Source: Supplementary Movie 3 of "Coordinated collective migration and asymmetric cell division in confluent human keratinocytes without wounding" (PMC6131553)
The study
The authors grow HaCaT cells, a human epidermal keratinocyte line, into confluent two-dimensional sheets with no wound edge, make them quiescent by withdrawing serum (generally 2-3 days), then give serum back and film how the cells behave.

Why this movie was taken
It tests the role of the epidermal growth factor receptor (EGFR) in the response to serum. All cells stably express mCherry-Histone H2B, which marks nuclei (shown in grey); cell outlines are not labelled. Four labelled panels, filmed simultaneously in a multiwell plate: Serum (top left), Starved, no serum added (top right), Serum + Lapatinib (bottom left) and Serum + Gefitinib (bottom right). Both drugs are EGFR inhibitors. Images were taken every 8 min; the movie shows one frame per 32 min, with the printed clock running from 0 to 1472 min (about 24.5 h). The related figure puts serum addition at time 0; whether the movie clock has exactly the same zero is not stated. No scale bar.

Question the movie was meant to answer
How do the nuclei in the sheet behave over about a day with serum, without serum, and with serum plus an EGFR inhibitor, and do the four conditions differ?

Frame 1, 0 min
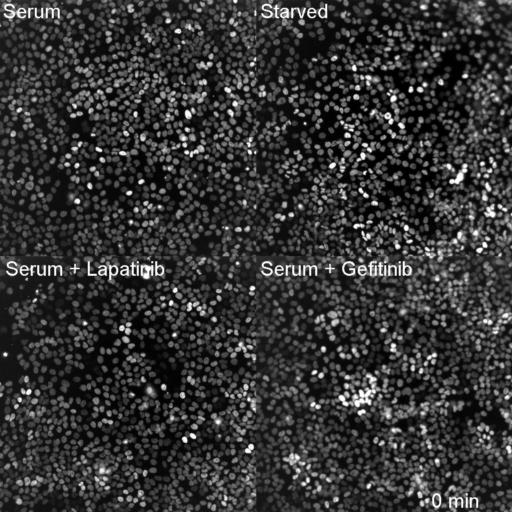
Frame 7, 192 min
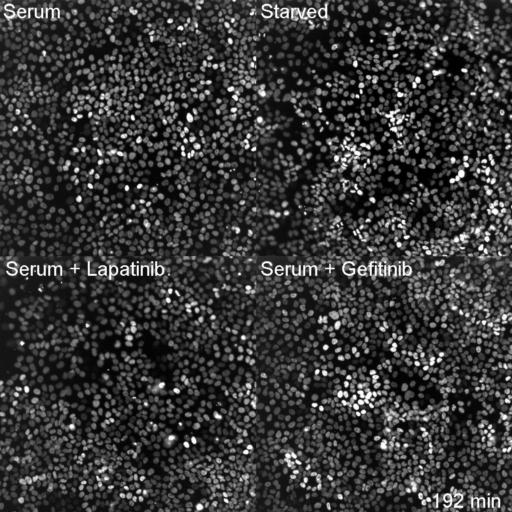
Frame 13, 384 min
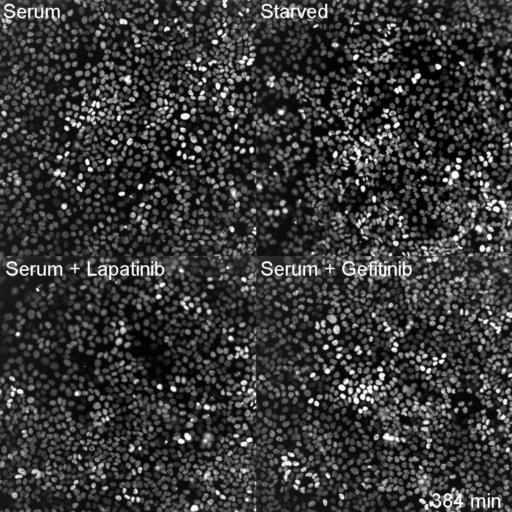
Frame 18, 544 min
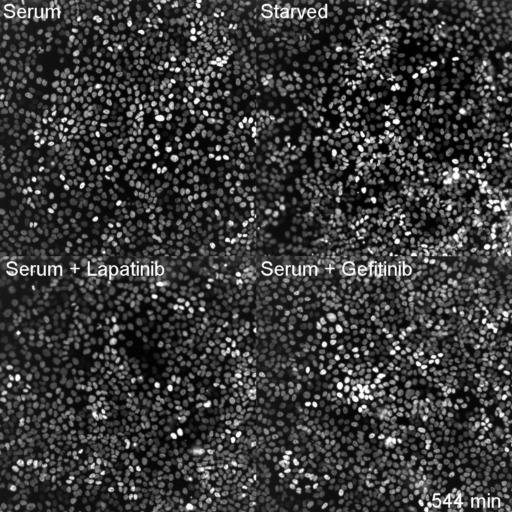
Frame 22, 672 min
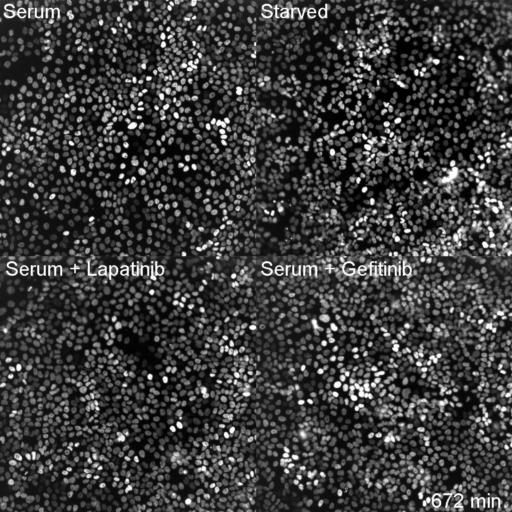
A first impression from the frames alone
Large nucleus swings into line with the coming flow about two hours before it moves. Seen: the nucleus's long axis is steep from 0 to 224 min. It lies nearly along the later flow direction by 288 to 320 min, while its position barely changes until about 416 min. It then travels with its long axis roughly along its path and tilts downward later as the path steepens. The notes say only that this cell joins late. Inference: polarity or local stress may align in this cell before it translocates, so alignment and motility would be separate, successive steps of the serum response. It would also fit the lapatinib sheet, which stays aligned but slow. Caveat: this is one nucleus, perhaps in an unusual polyploid cell, and the rotation could be passive shear from neighbours that were already moving.

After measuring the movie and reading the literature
One nucleus turns early; most cells do not
One large keratinocyte nucleus really does rotate onto the future travel direction about an hour or more before it is carried along, but only 3 of 167 tracked cells in this sheet did so while 7 of 167 did the opposite, so this looks like a chance rotation and not a step that prepares cells to move.

When a quiet keratinocyte sheet is woken by serum, do cells first turn to face the coming flow and only then move? Polarity markers and the 8-min frames that would settle the mechanism are not available here; nuclear angle can be tested, and it came out against the idea.

The event itself is real, in one nucleus. Its long axis stands at 93-112 degrees until 224 min and lies flat by 320 min; sustained leftward travel starts after 384 min. The lead is 64-96 min from the end of the turn, which includes a 2 px lurch in the later direction. Its neighbours start at about the same time, and the panel was already speeding up.

One nucleus cannot tell a step from a coincidence, so I tracked the sheet. The whole sequence, turning into line before onset and holding it, occurs in 3 of 167 cells, apparently including this one. Turning across the path and holding occurs in 7 of 167. In Supplementary Movie 2 the counts are 6 and 7 of 144. Just before onset 52 of 185 cells lie within 30 degrees of their later heading, where chance gives a third; in Movie 2, 60 of 168. Per-cell averages before onset have intervals that include zero in both sheets. Nuclei turn readily: up to 15% of 96-min windows exceed 60 degrees, some of that measurement noise.

The same measurement does find order where it exists. In the moving serum sheet nuclei lie weakly across the flow (-0.15), with little in the still panels. Movie 2 shows this only marginally frame by frame and not significantly per cell, and a trace precedes onset in the serum panel, so it is a lead only.

Some results lean the other way. Among larger nuclei, 18 of 38 were within 30 degrees before onset, against about 13 expected; this was a split chosen afterwards and includes the reader's nucleus. One time point in Movie 2 was positive. A weak tendency, or one confined to large cells, is therefore not excluded. Smooth shear from neighbours does not explain the turn; a push from one neighbour is untested.

The paper does not measure interphase nuclear angle. Its nucleus-to-Golgi alignment is flat at 5 h and builds from 10 to 20 h, after speed has begun to rise. A later study of the same HaCaT system reports cell shape and velocity direction as largely independent; another finds no elongation at 6 h, before flocking. Limits: nuclei are 6-11 px long, frames 32 min apart, and only cells with usable tracks through onset are counted.

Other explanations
(a) Alignment as a separate step before motility in the tracked cells generally (about 3%). For: this nucleus. Against: 3 of 167 versus 7 of 167 mirror cases, and 6 versus 7 of 144 in Movie 2; the paper's nucleus-to-Golgi alignment is at baseline at 5 h and builds between 10 and 20 h, while speed climbs from about 5 h (read by eye). (b) Pre-alignment confined to large, possibly polyploid cells (about 13%). For: 18 of 38 larger nuclei within 30 deg before onset. Against: the full sequence in 1 of 9 large cells here (this one) with 1 of 9 mirror, and 1 of 12 with 0 of 12 mirror in Movie 2; top 2% by area 0.081 +- 0.100 before onset. Low power; ploidy not measured. (c) Passive turning by moving neighbours (about 4%). Neighbour tracks fitted with an affine flow predict 0.7-0.8 deg per frame where 29 and 39 were observed, so smooth shear is rejected; a push from one neighbour cannot be tested at 32 min. (d) Artefact, object swap or splice (under 2%): bright, continuous in every frame, stable area.

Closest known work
PMC11023523 (opened at search terms) is nearest: same serum-reactivated HaCaT system; angles between cell-shape tensor and velocity field are 'largely independent' over time (its fig. S1, which I did not see), and its model omits shape for that reason. Same: axis has essentially no link to direction. Differs: cell shape and not nuclear shape. Left as new: only that nuclear axes, cell by cell around onset, also show no pre-alignment, a small extension. PMC12866692 (opened at search terms): HaCaT after EGF; aspect ratio and shape index raised at 30 h but not at 6 h, before flocking; elongation and not angle. PMC6131553 (source, opened): Golgi alignment builds at 10-20 h. PMC9371707 (opened at search terms): stress and fluidisation on exit from quiescence; no nuclear angle in the passages read. PMC6050267 (not opened, abstract opening): fish keratocyte stress fibres almost perpendicular to migration; a lead only.

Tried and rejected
Two first segmentations split the large bright nucleus and gave false axes; replaced, and the final one agrees with independent tracking within about 7 deg in every frame listed. An early threshold listing merged nuclei and was dropped. Smooth local shear tested and too small. 'Lapatinib sheet stays aligned': mean nuclear nematic components there are 0.13 or less in size, so the panel is not ordered as a whole by nuclear axis. Movies 4 and 5 unusable for nuclear shape. Not run: Golgi or lamellipodial markers and the original 8-min frames, which are not in the supplied data.

